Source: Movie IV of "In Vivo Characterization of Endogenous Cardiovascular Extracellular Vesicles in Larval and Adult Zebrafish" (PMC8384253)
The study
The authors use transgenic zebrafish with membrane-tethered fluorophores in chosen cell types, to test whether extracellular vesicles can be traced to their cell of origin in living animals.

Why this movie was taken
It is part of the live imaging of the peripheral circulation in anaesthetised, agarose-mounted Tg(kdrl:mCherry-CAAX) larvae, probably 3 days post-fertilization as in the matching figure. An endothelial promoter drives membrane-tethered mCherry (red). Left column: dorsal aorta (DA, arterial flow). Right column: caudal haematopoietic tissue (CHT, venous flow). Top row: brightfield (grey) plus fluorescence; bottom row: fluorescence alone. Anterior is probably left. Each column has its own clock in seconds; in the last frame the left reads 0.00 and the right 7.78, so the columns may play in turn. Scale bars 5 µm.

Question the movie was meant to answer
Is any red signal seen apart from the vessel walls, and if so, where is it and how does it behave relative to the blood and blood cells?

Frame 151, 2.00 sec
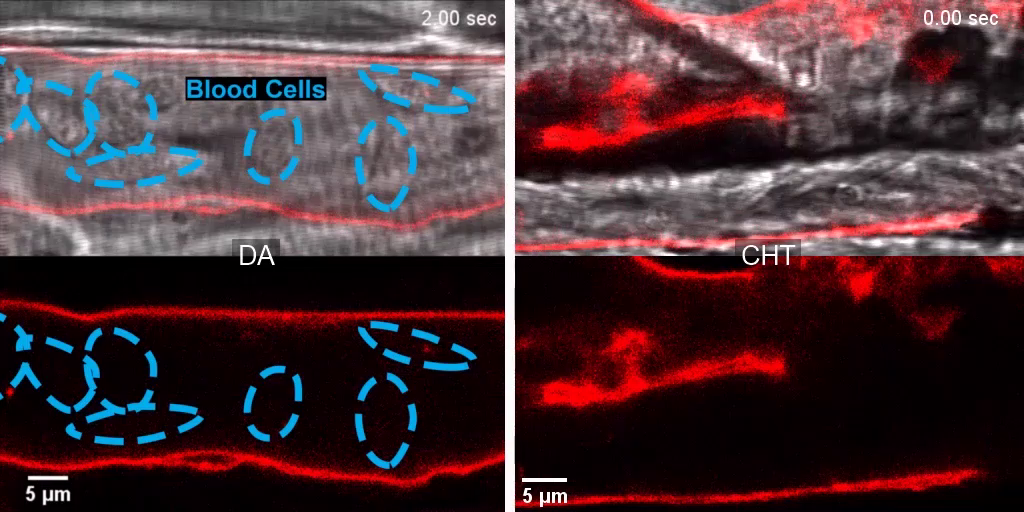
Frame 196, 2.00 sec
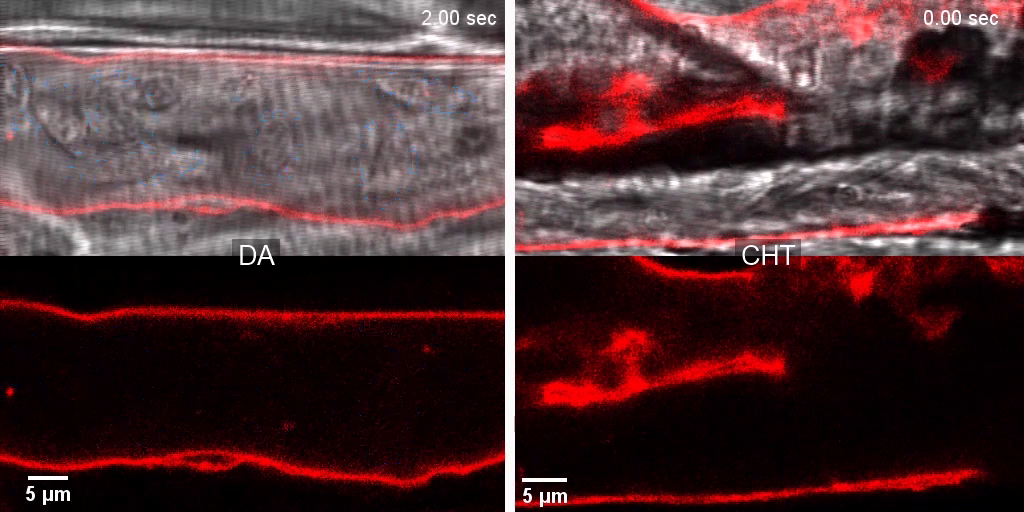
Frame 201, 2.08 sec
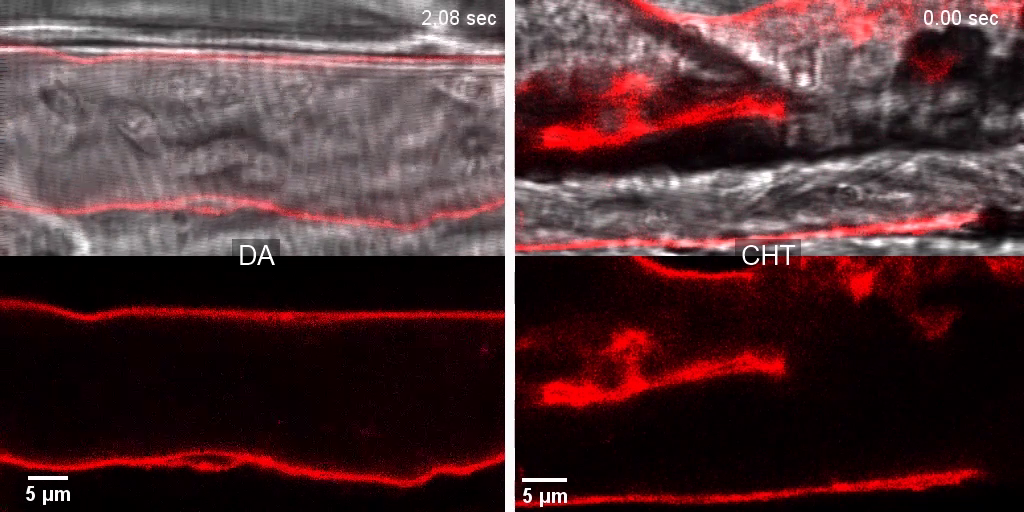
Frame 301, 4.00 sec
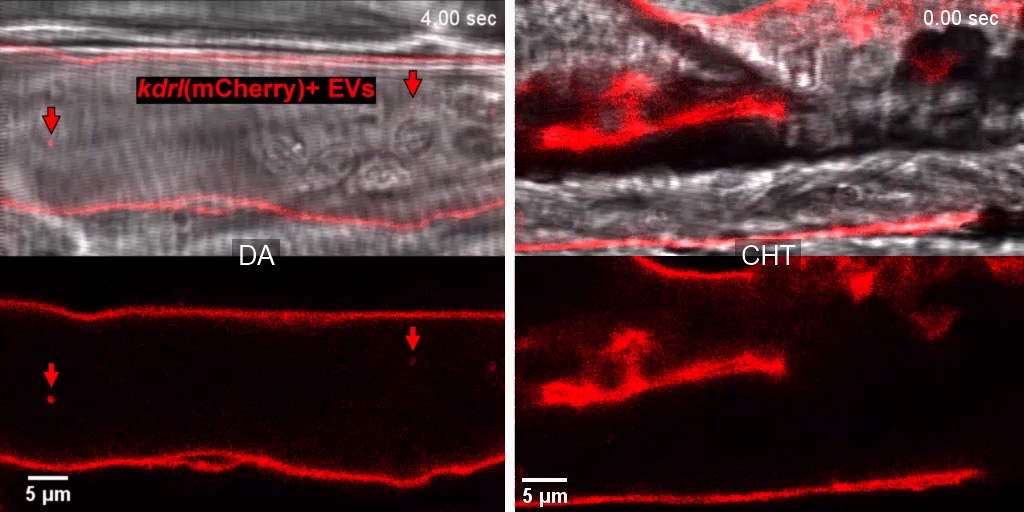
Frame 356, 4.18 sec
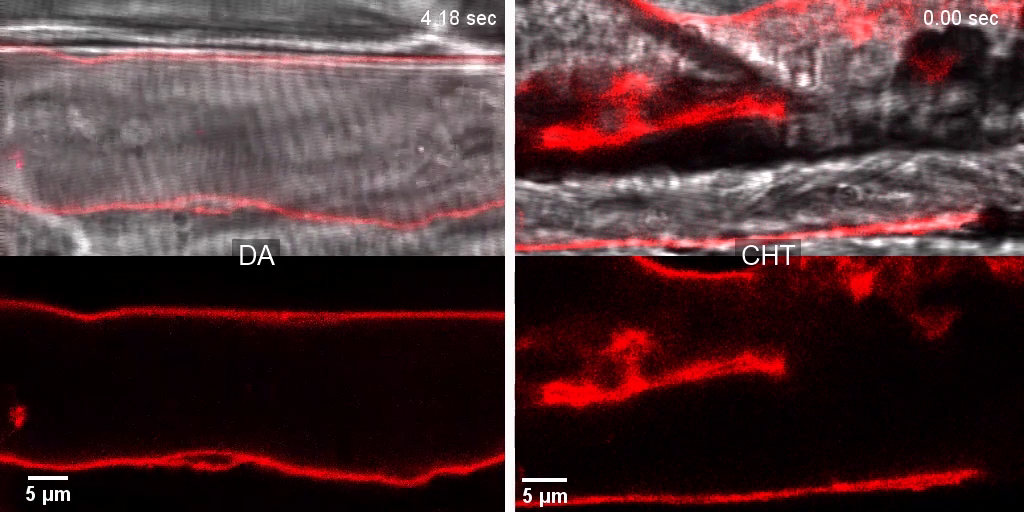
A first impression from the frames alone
A cell-sized body ringed with bright endothelial membrane puncta circulates in the aorta. Seen: an irregular mCherry patch enters at 4.18 s and proves to be the leading cap of a rounded body of about 8.5 by 6.5 µm with a punctate rim. It is far larger than the compact spots, and its label is clumped, unlike the smooth line of an endothelial plasma membrane. Known: kdrl-CAAX should mark endothelium and, for a time, cells derived from haemogenic endothelium, and phagocytes can take up labelled membrane. Inference: clumps at the periphery fit vesicles bound to or taken up by a leukocyte, or a blebbing apoptotic endothelial cell, better than a healthy detached endothelial cell. The background describes vesicles, not labelled circulating cells.

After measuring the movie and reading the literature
Blood cells carrying endothelial label drift in aorta
In one larval zebrafish recording whose vessel lining glows red, two cell-sized bodies clearly seen drifting in the aorta (and a third probable one) carry red patches or dots, so not all red signal in the blood is free vesicles, but what kind of cells they are is untested.

No marker in this file can say what these cells are, and all counts come from one fish. Within that limit, the observation is real.

The movie was made to show endothelial vesicles in blood. Between 4.18 and 4.58 s a rounded body of about 8 by 6 um crosses the dorsal aorta, with a bright red cap and smaller dots near its edge. Brightfield shows a matching outline. A satellite dot keeps its offset from the cap within about 3 pixels over about 360 pixels of travel. Some rear dots are not recovered in later frames, so only part of the pattern is shown to be fixed.

One feature changes the reading. In frame 361 the dots sit on a faint, nearly complete red rim. One fit found it in 13 of 13 usable sectors, against at most 2 at empty positions and at most 3 at three unlabelled cells. An earlier fit gave 11 of 13, with two upstream sectors failing. This is one body in one compressed frame. A single plane cannot say whether the dots lie on or just inside the surface.

A second clear body (11.70-12.10 s) has bright clumps on one side of a brightfield cell outline. Its lower dot shifts by about 2.3 um relative to the clumps, so it may be rotating or separate. A third, probable body at frames 493-497 has red dots at a cell edge; a dim group in the CHT has no clear cell outline. None of the 4 other movies showed such a drifting cell in sampled frames, and only two of them carry this label.

The first reader preferred vesicles on a leukocyte or a dying endothelial cell. The rim weakens that for the first body. At 3 dpf, blood cells born from haemogenic endothelium can be expected to retain some kdrl-driven protein (established knowledge), and a cd41/kdrl double line is used to follow their birth. Retained label is my leading account, at about 35%, barely ahead of a circulating phagocyte with scavenged endothelial membrane; the source itself shows red compartments in a stationary macrophage. The second body fits uptake or binding better, but its rim was judged only by eye. The two may have different causes.

The paper says the particles move independently of blood cells, and allows that aggregated vesicles may travel together. Two clear cases here move on or in cells. Whether such spots entered its counts is unknown. This is a modest caveat with a probably ordinary cause. A cd41 or runx1 reporter with mpeg1 and fast volumetric imaging would test it.

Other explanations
Circulating phagocyte or other leukocyte holding scavenged endothelial membrane (about 32%): for, the source shows red compartments in an mpeg1+ intravascular macrophage, and macrophages take material from blood stem cells; against, that macrophage is stationary, and uptake alone does not predict a full rim.
Endothelial vesicles bound to blood cells (about 18%): for, edge clumps on bodies 2 and 3; against, the rim of body 1 unless many dim vesicles coat it.
Dying or detached endothelial or haemogenic cell (about 13%): for, clumped label; endothelial apoptosis occurs at this age in brain vessels; against, intact round outline.
Chance cluster or artefact for body 1 (about 2%): against, satellite offset steady within about 3 px, brightfield outline, rim absent at controls. Not excluded for the CHT group or for the lower spot of body 2.

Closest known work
Nearest: PMC8384253 (source; opened), red compartments in a stationary intravascular macrophage of the same line. Left as new: two bodies carried freely in aortic flow with label at their edge, one with a faint rim.
PMC9524573 (opened, passages): macrophages take fluorescent material from nascent blood stem cells in the CHT at 56-106 hpf; cd41:GFP;kdrl:mCherry follows the transition. The passages read do not describe capped CAAX label on freely drifting cells.
PMC5112695 (opened, passages): mouse circulating leukocytes bear endothelial claudin-5, possibly by vesicles; different species and inflamed state.
PMC6031709 (opened, passages): microglia engulf apoptotic kdrl:EGFP endothelial cells at 3-3.5 dpf; not circulating.
PMC4401649 (opened, passages): pruning without endothelial death in another vascular bed.

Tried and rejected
Repeated frames or annotation freeze: excluded for 349-389. Chance cluster for body 1: rejected on the steady satellite offset and outline, without a shear calculation. Rim from noise: rejected with controls in the same frame, n = 1 frame. Rigid lower spot on body 2: claimed at first, withdrawn because the offset shifts about 2.3 um. Whole bright green cells in Video I are another promoter, not a control. One cell-sized Annexin body in Video III lies in the pericardial space. One analysis call returned nothing and was rerun.

